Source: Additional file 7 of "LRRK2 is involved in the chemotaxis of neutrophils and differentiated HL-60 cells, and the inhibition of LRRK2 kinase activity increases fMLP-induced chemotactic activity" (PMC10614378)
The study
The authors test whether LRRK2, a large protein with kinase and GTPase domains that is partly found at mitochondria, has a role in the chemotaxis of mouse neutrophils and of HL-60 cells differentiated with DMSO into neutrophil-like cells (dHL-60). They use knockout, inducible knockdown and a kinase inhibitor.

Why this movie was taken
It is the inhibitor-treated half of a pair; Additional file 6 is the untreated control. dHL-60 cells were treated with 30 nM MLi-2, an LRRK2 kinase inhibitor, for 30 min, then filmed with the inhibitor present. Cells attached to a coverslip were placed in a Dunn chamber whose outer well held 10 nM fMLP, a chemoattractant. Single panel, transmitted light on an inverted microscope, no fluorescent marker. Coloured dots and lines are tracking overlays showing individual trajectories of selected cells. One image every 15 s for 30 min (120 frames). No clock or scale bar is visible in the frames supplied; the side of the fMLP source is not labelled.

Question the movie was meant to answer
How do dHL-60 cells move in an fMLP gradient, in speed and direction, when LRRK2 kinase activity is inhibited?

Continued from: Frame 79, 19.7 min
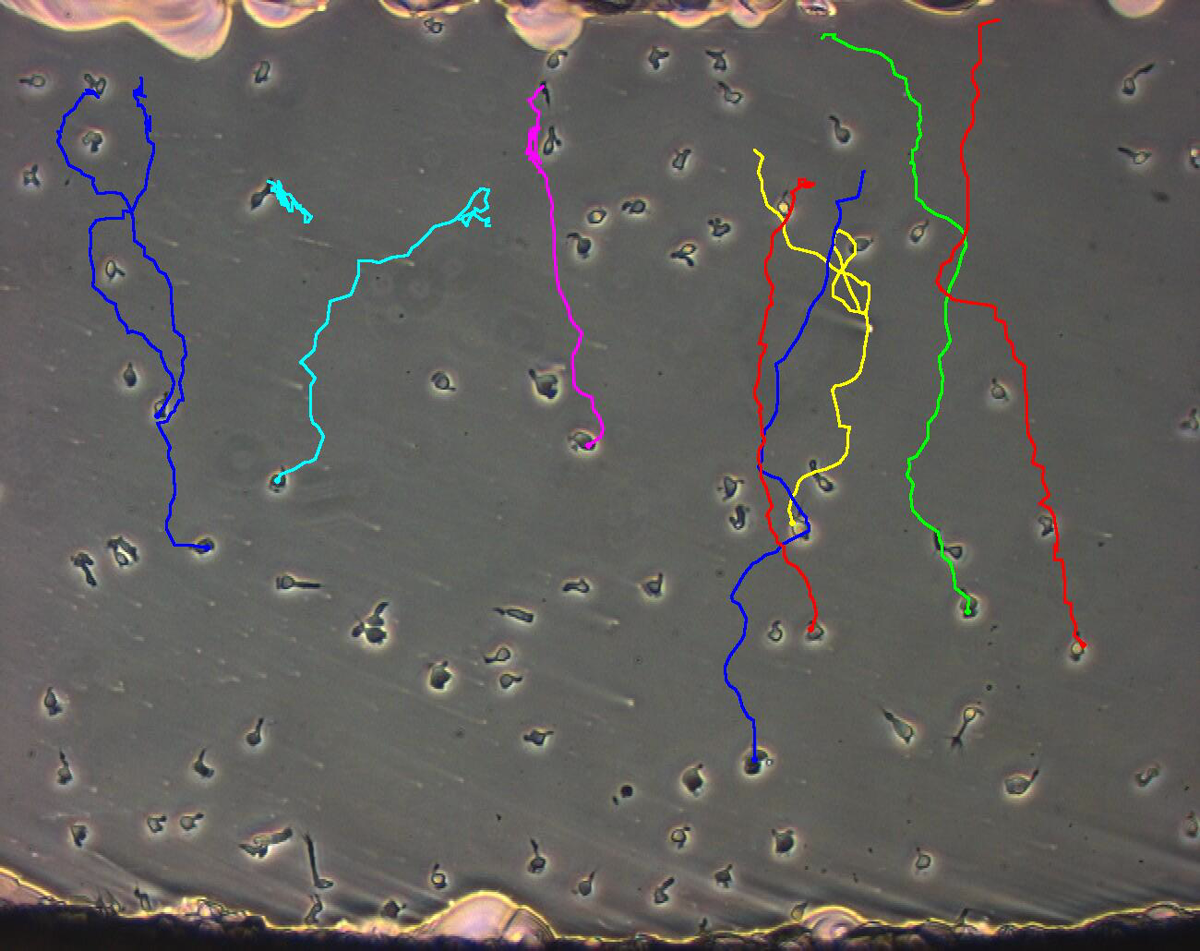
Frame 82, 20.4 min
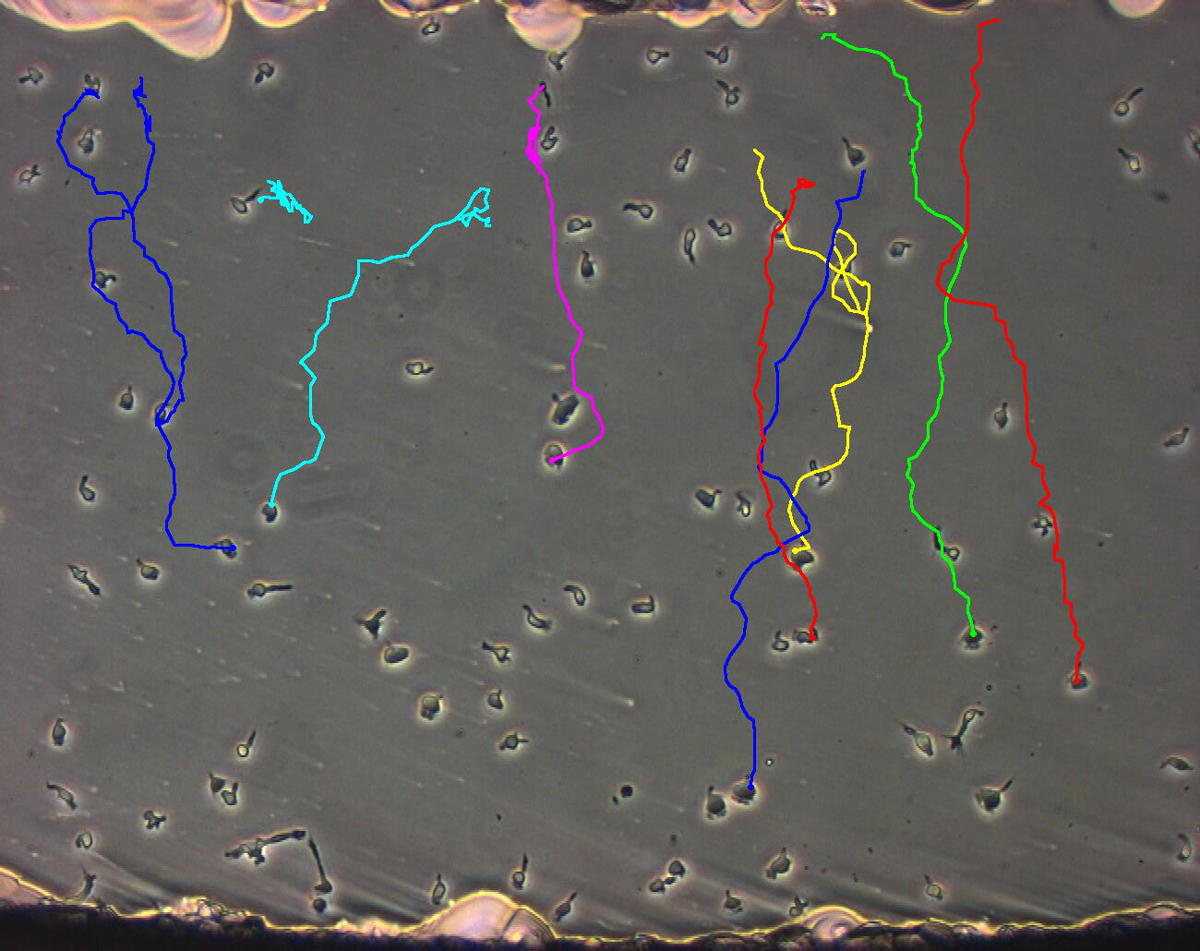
Front–rear polarity is holding with LRRK2 kinase inhibited even where steering is not. Over 45 s about half the tracked cells gain roughly a body length inward. One cell that had turned sideways keeps going, another now swings sideways in the opposite direction, and neither stops, while a third sideways mover turns inward. A persistent actin front probably carries them until fMLP signalling re-biases it; a common drift could not push them apart.

The formerly looping cell, now clear of its neighbours, moves inward and spreads into a crescent across its path, which further supports contact having hindered it. One mid-bridge cell stalls after about 20 s as it widens and a neighbour closes in. The deepest cell still advances as another neighbour draws alongside, so proximity alone does not stop migration. The lobed central cluster separates again, while near the far edge an elongated cell stretches until its tip meets the forked one.

The longest-paused cell has now set off, rounded body leading and tail behind, but mostly sideways, so ending a pause does not by itself give it the shared direction.

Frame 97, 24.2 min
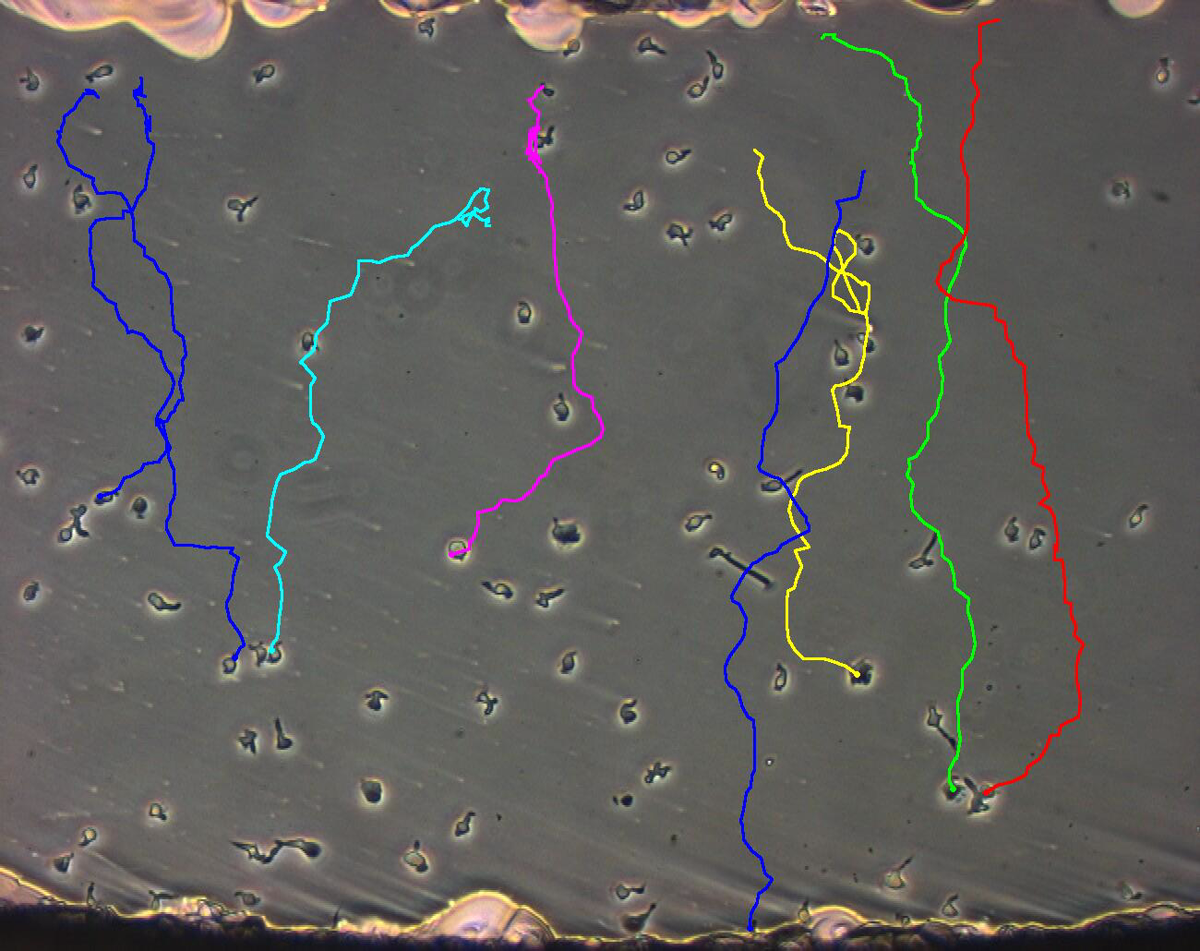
Chemotaxis can carry a cell across the whole bridge with LRRK2 kinase inhibited: the deepest tracked cell gains about five body lengths in under four minutes and reaches the far edge. Several others advance three to five, so directed crawling is not visibly fading.

Steering errors keep recovering. Of the two cells last sliding sideways in opposite directions, one turns inward and the other takes an oblique inward path, probably as fMLP re-biases their fronts. Another near mid-bridge veers sideways instead. The formerly looping cell advances, meets a tracked cell and its neighbour, then turns sideways, again consistent with contact diverting it. Two other tracked cells converge beside an untracked neighbour.

The tracked cell it met runs about three body lengths sideways. At about 23.4 min that cell vanishes from its place between two images, its trail ends, and a similar compact cell lies nearly three body lengths back toward the starting edge. It may have lost its grip and resettled, though two unrelated cells are possible. The newcomer touches, then leaves, the end of a thin rod that an untracked mid-bridge cell had stretched into within about two minutes, so the rod itself does not part.

The longest-paused cell crawls sideways and then back, and its trail ends at about 22.4 min with almost no inward gain.

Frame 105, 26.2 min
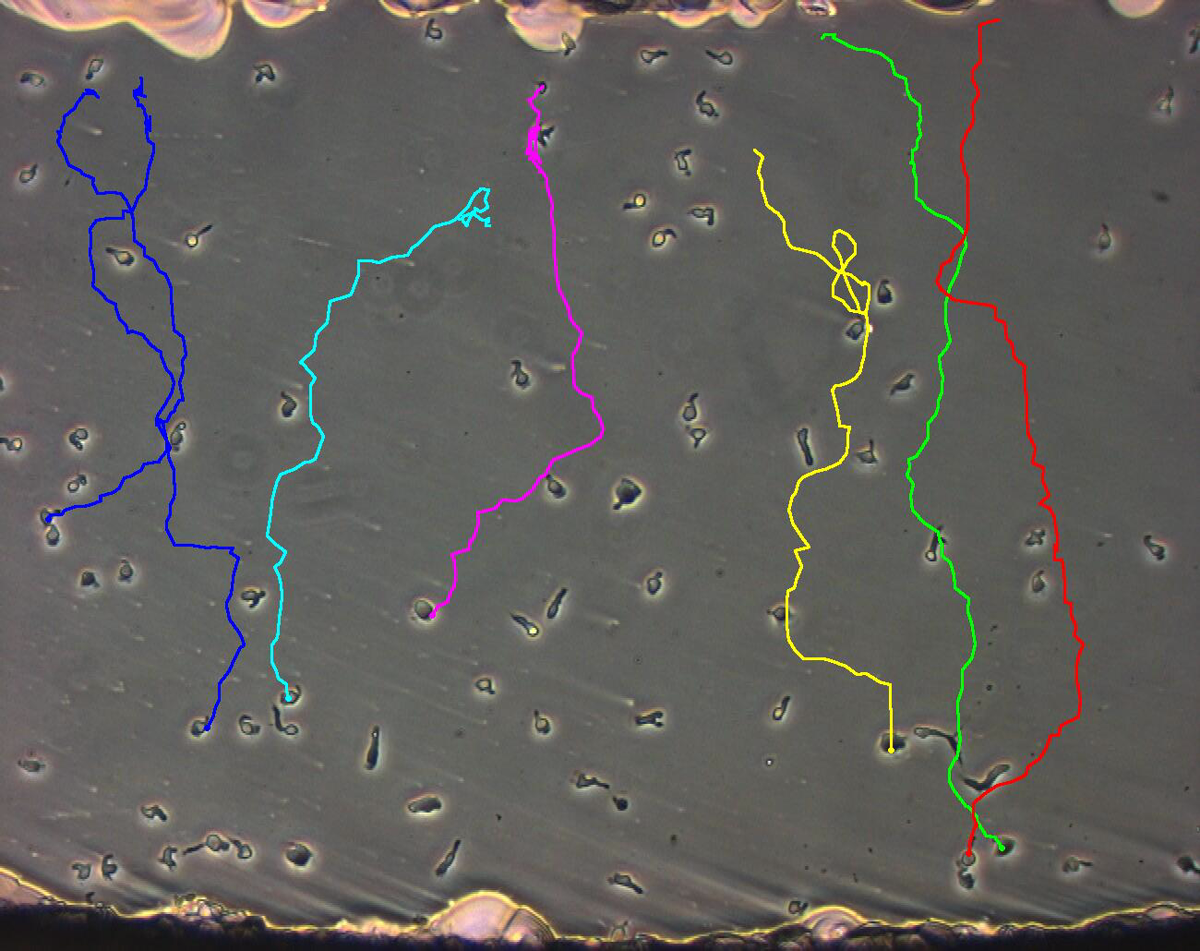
Steering keeps correcting itself with LRRK2 kinase inhibited: over two minutes most tracked cells gain roughly one to three body lengths inward. The formerly looping cell slides sideways, pauses for about 30 s from 25.0 min, then turns almost at a right angle and heads straight inward. That pause probably reflects one front weakening while fMLP signalling favours another. One tracked cell just past mid-bridge still goes sideways among neighbours, slowing by the end.

Crowding does not prevent arrival. Two tracked cells meet near the far edge at about 25 min and part on crossed paths, both deeper; their overlap makes swapped identities possible. The untracked neighbour stays behind, stretched crosswise.

Strongly stretched cells regain compact form. The mid-bridge rod shortens from about 25 min and appears to end as a compact cell, favouring a separate, contractile cell over a shed fragment. The long cell near the far edge also gathers into one broad body, probably through myosin II contraction and release of adhesion.

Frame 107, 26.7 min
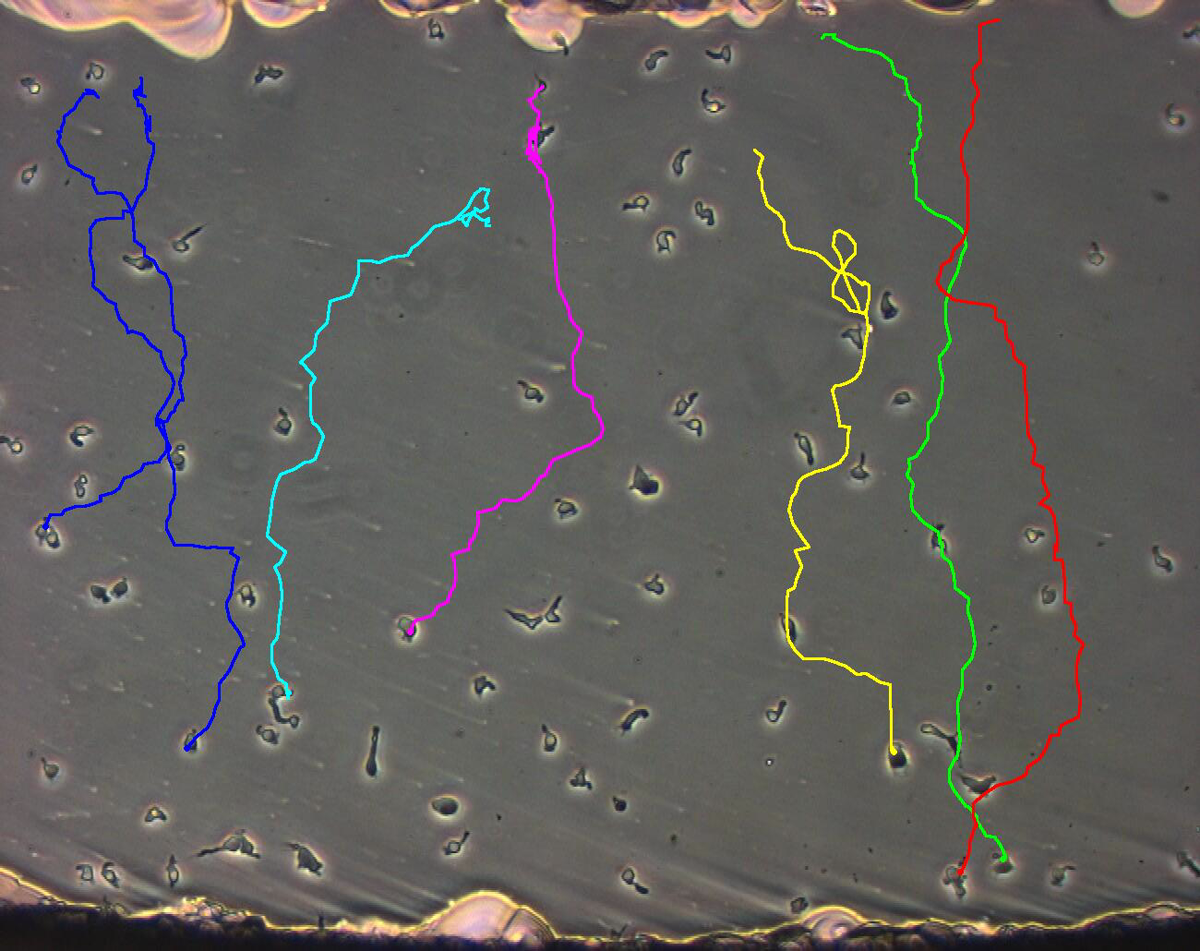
Inward advance is uneven over these 30 s with LRRK2 kinase inhibited: some tracked cells gain up to about a body length, while three barely progress. The two near the far edge edge closer to it, and two others follow oblique paths, so none with a clear body reverses. The cell that had been sliding sideways has nearly stopped beside its neighbour, and another stalls where it touches a curved, untracked cell, so contact may be holding both. The formerly looping cell also slows as a compact, dark body without a new touching neighbour, so a pause while its front rebuilds is equally plausible.

Untracked cells reshape faster than they travel. In mid-bridge, a cell with a bright, rounded end flattens in the last 15 s into an angular, pointed body and meets its neighbour, probably through renewed actin-driven spreading. Near the far edge, a chain of cells gathers into one broad cluster, while a nearby long rod stays stretched, consistent with a firmly attached rear.

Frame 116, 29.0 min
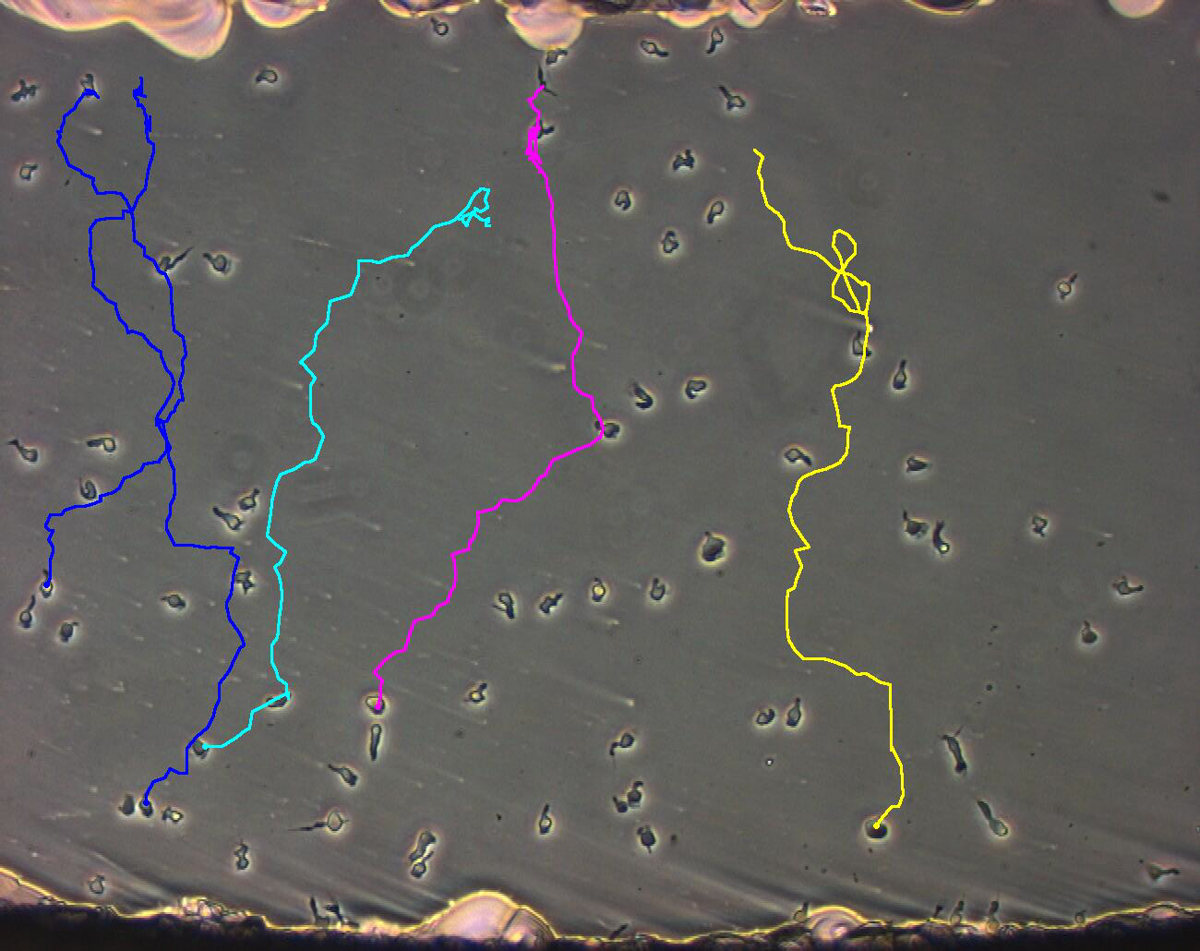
Directed crawling now takes two tracked cells to the far edge with LRRK2 kinase inhibited: one reaches it by about 27.7 min and the other by 28.2 min. Their trails then disappear, so what they do at the edge cannot be followed. The other tracked cells gain roughly two to three body lengths, most of them inward.

The cell that had stalled after sliding sideways turns almost at a right angle and heads inward from about 27 min. Its halt was therefore a pause before reorientation, probably while fMLP signalling favoured a new front. The cell held against a curved neighbour also breaks free, but travels mostly sideways at first. The formerly looping cell widens into a crescent by 27.5 min and keeps advancing, then becomes compact again.

Nearby, an untracked crosswise cell lengthens along the direction of travel and moves inward. Its neighbour also puts its bulk in front, but a long tail stays anchored behind, consistent with slow rear release. The forked mid-bridge body parts into two, favouring touching cells.

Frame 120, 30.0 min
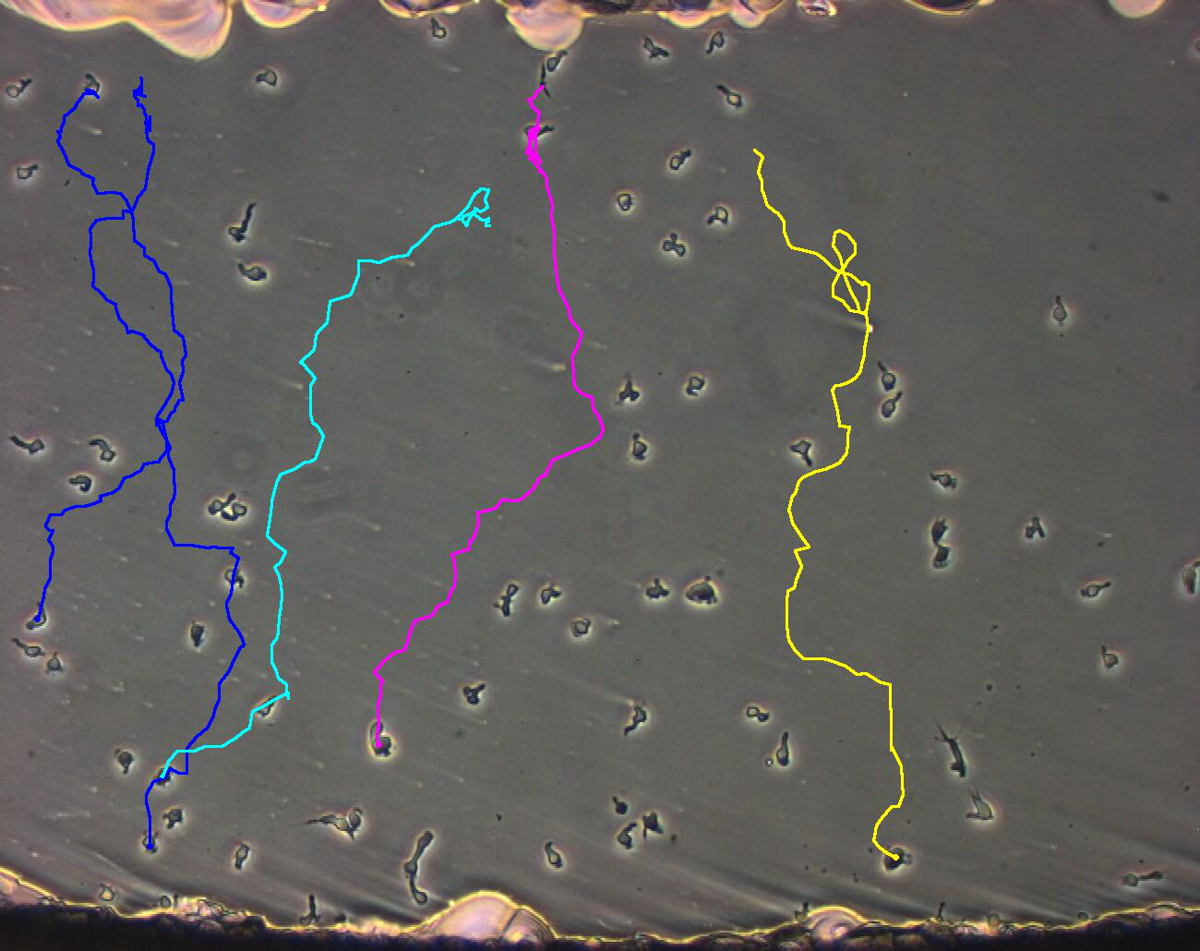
Chemotaxis is still running when the movie ends: with LRRK2 kinase inhibited, the five remaining tracked cells gain roughly one to two body lengths in this last minute, none reversing. The formerly looping cell swings to one side while still advancing, and the cell that had escaped its curved neighbour still moves obliquely.

Contacts are tolerated. One tracked cell reaches a slender neighbour by 29.2 min and moves onto it while that neighbour's far tip stays nearly fixed; they end as one overlapping mass. Three untracked cells meet and separate within the minute. In mid-bridge, a large pear-shaped cell advances and broadens into a dome with its tail behind, probably as its Arp2/3-driven front widens. Near the far edge, a touching pair stretches along a thin neck as its leading end advances, consistent with two tethered cells.

So adhesion, polarity and gradient bias all operate under MLi-2, with frequent detours. Whether speed or accuracy is reduced needs the control's tracks.

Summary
DHL-60 cells crawl by protruding an actin-rich front, gripping the glass and pulling in a contractile rear. In neutrophils generally, fMLP receptors bias where that front forms. With LRRK2 kinase inhibited, cells were already asymmetric at 0 min and switched between compact and spread shapes within 15–30 s. A shared direction was hinted at by 1 min and sustained by 6.3 min, when several tracked cells were crossing the bridge while compact neighbours stayed put, which argues against drift. Untracked cells shared the bias, without net sideways movement. Steering was imperfect. One cell looped back toward its starting edge between about 7 and 10 min, advanced again from about 11 min, and was near the far edge at 30 min. Other tracked cells started late or slid sideways, and most later turned inward. Of 18 tracked cells, three reached the far edge, by about 24, 27.7 and 28.2 min. Five were still tracked at the end, two of them near that edge and three others past the middle. Four left the field sideways and six trails ended inside it. Contacts diverted some cells but rarely held them for long, while some rears stayed anchored for minutes.

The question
Under MLi-2, dHL-60 cells remain motile and most tracked cells move across the bridge in one direction, probably up the fMLP gradient. The 15.6, 20.4 and 30.0 min frames show this best. Nine of the ten cells tracked for more than 20 min made net inward progress of about 0.6–1.1 body lengths per minute, with 59–86% of their path converted into inward distance; the tenth made almost none. Pauses, loops and near-right-angle turns make both speed and direction unsteady. In the untreated control movie, measured the same way over all cells, average speed was about 0.7 body lengths per minute, as here. The inward share of the path was 0.38 (95% interval 0.33–0.44) in the control and 0.33 (0.27–0.39) here, so this pair shows no gross change. One film per condition cannot exclude a modest increase or decrease. A scale and the source side are missing. Hand-tracked cells all began near one edge, and those still followed late may overstate success. LRRK2 inhibition itself is not measured here.

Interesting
First, cells can lose direction without losing motility: the looping cell kept crawling through its turns, then recovered. Polarized neutrophils often steer an existing front round in a U-turn instead of repolarizing, and in HL-60 cells myosin II makes the rear resist new receptor input (PMC8595366), which fits this path. I am confident of the behaviour but unsure of the cause. Turning-angle statistics against the control and uniform fMLP, plus imaging of a Rac or PI3K reporter, would test this.

Second, several tracked cells jittered for minutes before setting off, at times from about 4.5 to 20 min. Gradient build-up alone would not readily explain such staggered starts, so each cell may need to cross a threshold for a dominant front. Confidence is moderate. Imaging a fluorescent tracer of the gradient together with an actin probe would help.

Third, some cells stretched into long necks with anchored ends, notably mid-bridge, where the far end held for about six minutes and then drew in. Slow adhesion release or weak rear contraction is plausible. However, some necks joined two cells, and the untreated control also contains long, rod-like cells, so the stretching need not come from the inhibitor. Membrane and nuclear labels, integrin and phospho-myosin imaging, and washout of MLi-2 would distinguish these.

